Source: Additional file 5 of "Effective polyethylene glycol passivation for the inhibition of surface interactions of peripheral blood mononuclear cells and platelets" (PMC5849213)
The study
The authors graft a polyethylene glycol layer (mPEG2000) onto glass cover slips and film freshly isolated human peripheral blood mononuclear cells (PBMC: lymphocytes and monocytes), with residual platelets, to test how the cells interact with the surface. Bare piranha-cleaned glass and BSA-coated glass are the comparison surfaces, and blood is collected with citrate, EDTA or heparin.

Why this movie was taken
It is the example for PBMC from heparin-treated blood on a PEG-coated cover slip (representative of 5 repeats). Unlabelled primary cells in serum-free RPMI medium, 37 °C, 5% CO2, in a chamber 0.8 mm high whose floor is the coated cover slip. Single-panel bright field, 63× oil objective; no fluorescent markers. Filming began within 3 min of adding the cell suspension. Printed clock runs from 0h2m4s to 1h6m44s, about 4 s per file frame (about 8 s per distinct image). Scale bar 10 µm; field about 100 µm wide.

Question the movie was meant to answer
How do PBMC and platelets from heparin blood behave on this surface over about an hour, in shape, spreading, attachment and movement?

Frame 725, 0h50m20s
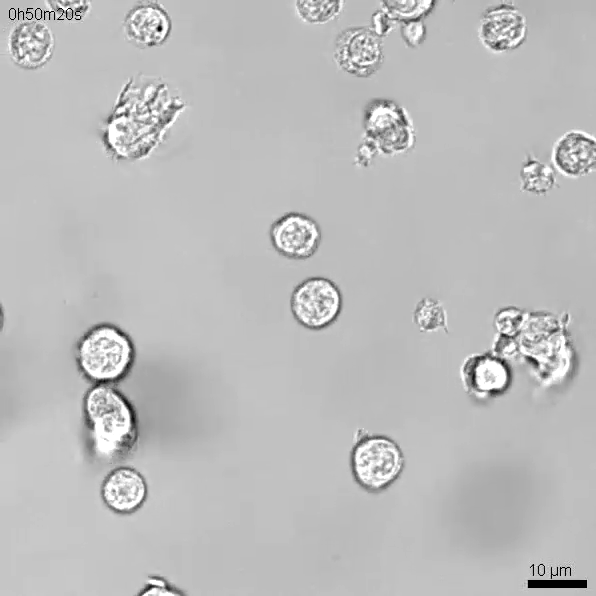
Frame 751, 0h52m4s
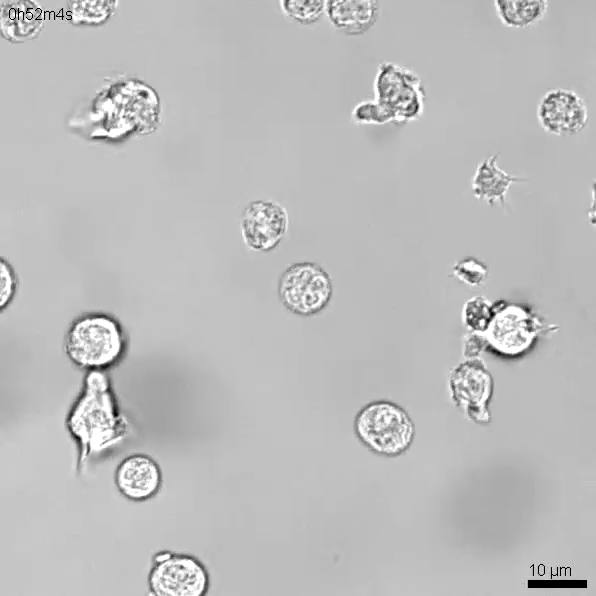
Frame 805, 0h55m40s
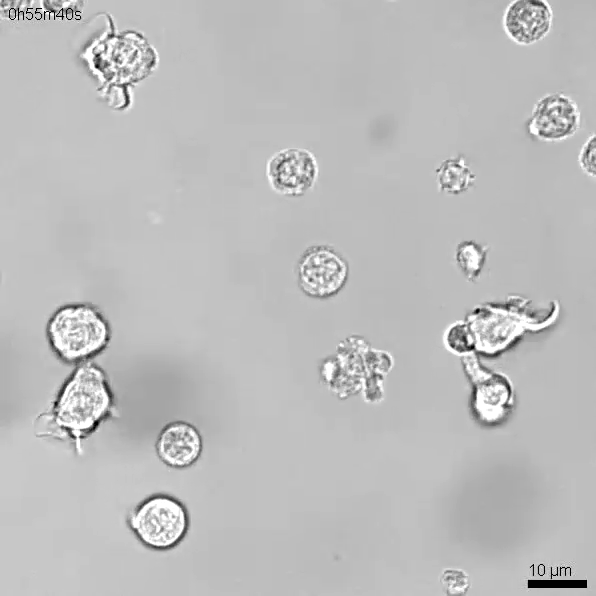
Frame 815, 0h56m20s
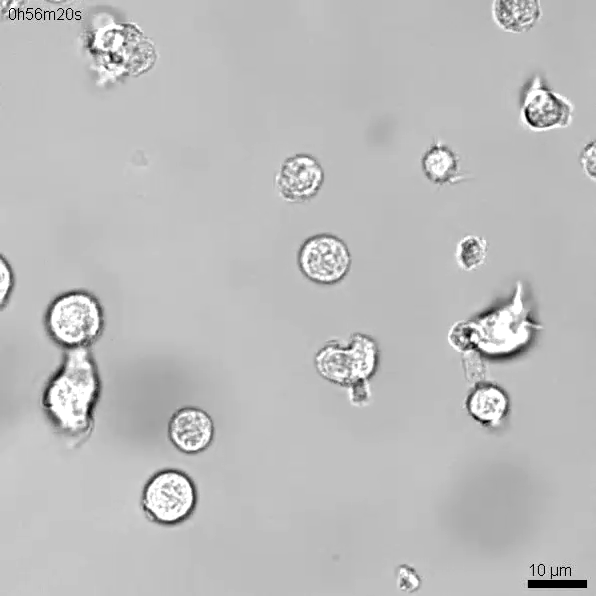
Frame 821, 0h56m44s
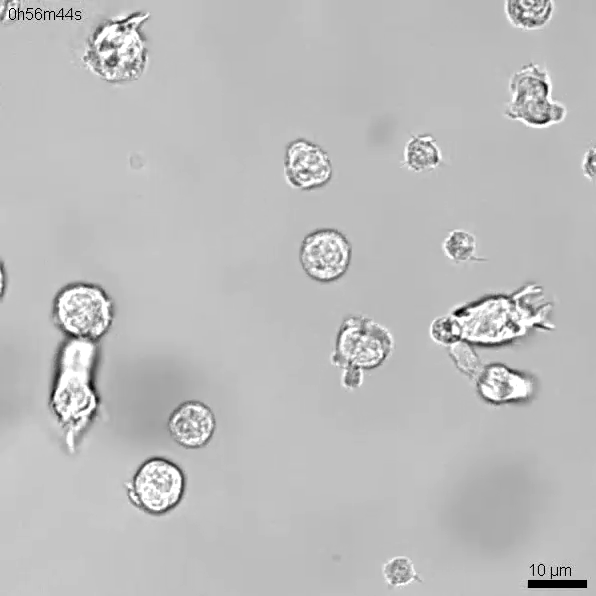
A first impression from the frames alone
Polarity ends twice by the same route: the body empties into the uropod, then the cell rounds up. Seen: the cell has a knobbed tail from about 42 to 48.5 min, pours its body through a waist into the tail at about 49 min, and is round by 50 min. It polarises again at about 54.5 min, repeats the flow near 1h2m, and is nearly round at 1h3m with only a stub left. The notes called this front-rear reversal, but neither event is followed by sustained travel with a new tail behind. It may instead be how an unanchored cell shuts polarity off, as part of a cycle of roughly 13 min (polarise, empty into the tail, round up, polarise again). Established: a uropod is normally the contractile rear, so flow into it means the pressure gradient has inverted. Inference: myosin tension moves to the old front, or the uropod cortex weakens. Two events in one cell cannot establish a rule.

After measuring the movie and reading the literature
Floating white blood cells empty into their tails
In three movies on a surface that white blood cells cannot spread on, six tailed cells, probably lymphocytes, rounded up by pouring the body into the tail, which swelled into the new round cell, usually within one to two minutes, while the old body shrank to a stub.

A polarised leukocyte normally pushes at a soft front and squeezes at a contractile tail, the uropod (established knowledge). The first reader saw one floating cell lose its shape twice by the opposite flow. That is confirmed. In both events the thin tail swells at its tip, grainy contents cross the waist, and the cell becomes round at the tail position with the old body left as a stub that is then absorbed. The tail side grows from 21% to 68% of the outline in 48 s, and from 31% to 78% in 32 s, without the tip being pulled in during filling. This is not tail retraction.

The count is 8 clear events in 6 cells, in 3 of 3 PEG movies: heparin 3 in 2 cells, citrate 4 in 3, EDTA 1 in 1. Heparin is therefore not required. Four citrate candidates were ambiguous and not counted. Three of the eight clear events were scored by eye only, and the detector missed one, so I give no frequency among tail losses.

Some tests could not be run. BSA and glass were seen only as coarse sheets, so whether the event needs a non-adhesive floor is unknown. There are no labels or inhibitors, so the cause, the nucleus, cell type and uropod identity are inferences.

Evidence against a wider rule is plain. One cell kept its tail about 40 min. Another swelled its tail, drained it back and stayed tailed. The 13 min cycle fits two events in one cell but not a citrate cell, whose clear events near 591 and 699 are 7 min apart. Projected area fell on rounding, so constant volume is not shown, and neck-based shares were missing or erratic in several frames.

The best description is bleb-like: the tail yields, the contents cross, and the cell relaxes to a sphere. Whether the tail weakens or the old body squeezes harder is untested. A reversal that does not become travel remains possible, because drift hides direction.

The paper passages read and Figures 6 and 7 do not describe this. Figure 8 was not opened; its caption concerns immobilisation. The nearest paper opened, PMC8595366, reports light-driven reversal in confined neutrophil-like cells. What is left as new is the spontaneous, unconfined body-into-tail route ending in a round cell. Older lymphoblast oscillation work was not reached, so I call it a new case of a known kind.

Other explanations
1. Simple tail retraction: about 3% for the two named events; tip not pulled in during filling and tail share rises. The frames did not meet the first reader's refutation test.
2. Tail is a platelet or second cell: about 2%; contents pass continuously through the neck.
3. Focus or rotation artefact: about 3% for the named events. Focus spoils citrate 375-385, not counted as clear.
4. Front-rear reversal, the new round end becoming the front: about 15%. The cell rounds and no sustained travel was recognised, but field drift hides direction and was not corrected.
5. The tail is a pseudopod or stable bleb, so polarity is not inverted: about 25%. A long-lived knob opposite a ruffling body favours a uropod, without proof.
6. Serum-free medium, isolation or light as trigger: about 20%, untested; these concern the trigger and can hold with the main description.
Rivals 1-3 test the observation; 4-6 overlap with the mechanical description and need not sum to one.

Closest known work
Nearest paper opened: PMC8595366 (keyword passages). Same: a leukocyte-like cell switches front and rear; myosin II limits it. Differs: HL60 cells confined in channels, light-driven, ending in reversed migration. Left as new: unconfined, unstimulated blood cells whose body enters the tail and which end round.
Search abstracts only, not opened: PMC4328143, contractility fluctuations start stable-bleb polarity in zebrafish progenitors; PMC4598863, a resilient rear cortex in Dictyostelium impedes unproductive blebbing; PMC2808253, T cells without microtubules lack a stable uropod and often bleb; PMC6391022, bleb inflation by cytoplasm inflow at constant cell volume. None of these abstracts describes a tail taking in the body.
Lead from memory, not found or tested: older work on cortical oscillation in lymphoblasts after microtubule loss. It could remove most of the novelty.

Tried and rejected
Tracker merged the target with neighbours from 839, so those rows of a check were discarded and event 2 was remeasured in a box. The strict detector gave 7 candidates: main 717 and citrate 731 clear, citrate 403 probable, and 4 EDTA ones not events. The looser one gave 34: 7 clear events, 4 ambiguous citrate ones (near 307, 341, 401, 635), the rest mostly round or irregular cells. It missed the second heparin cell, so it is incomplete and gives no proportion of tail losses that use this route. A large elongated citrate cell (435-465) rounded without this sequence, and a small EDTA protrusion (319-335) flattened back; neither had a knobbed tail. Events were scored by one viewer, not blind.

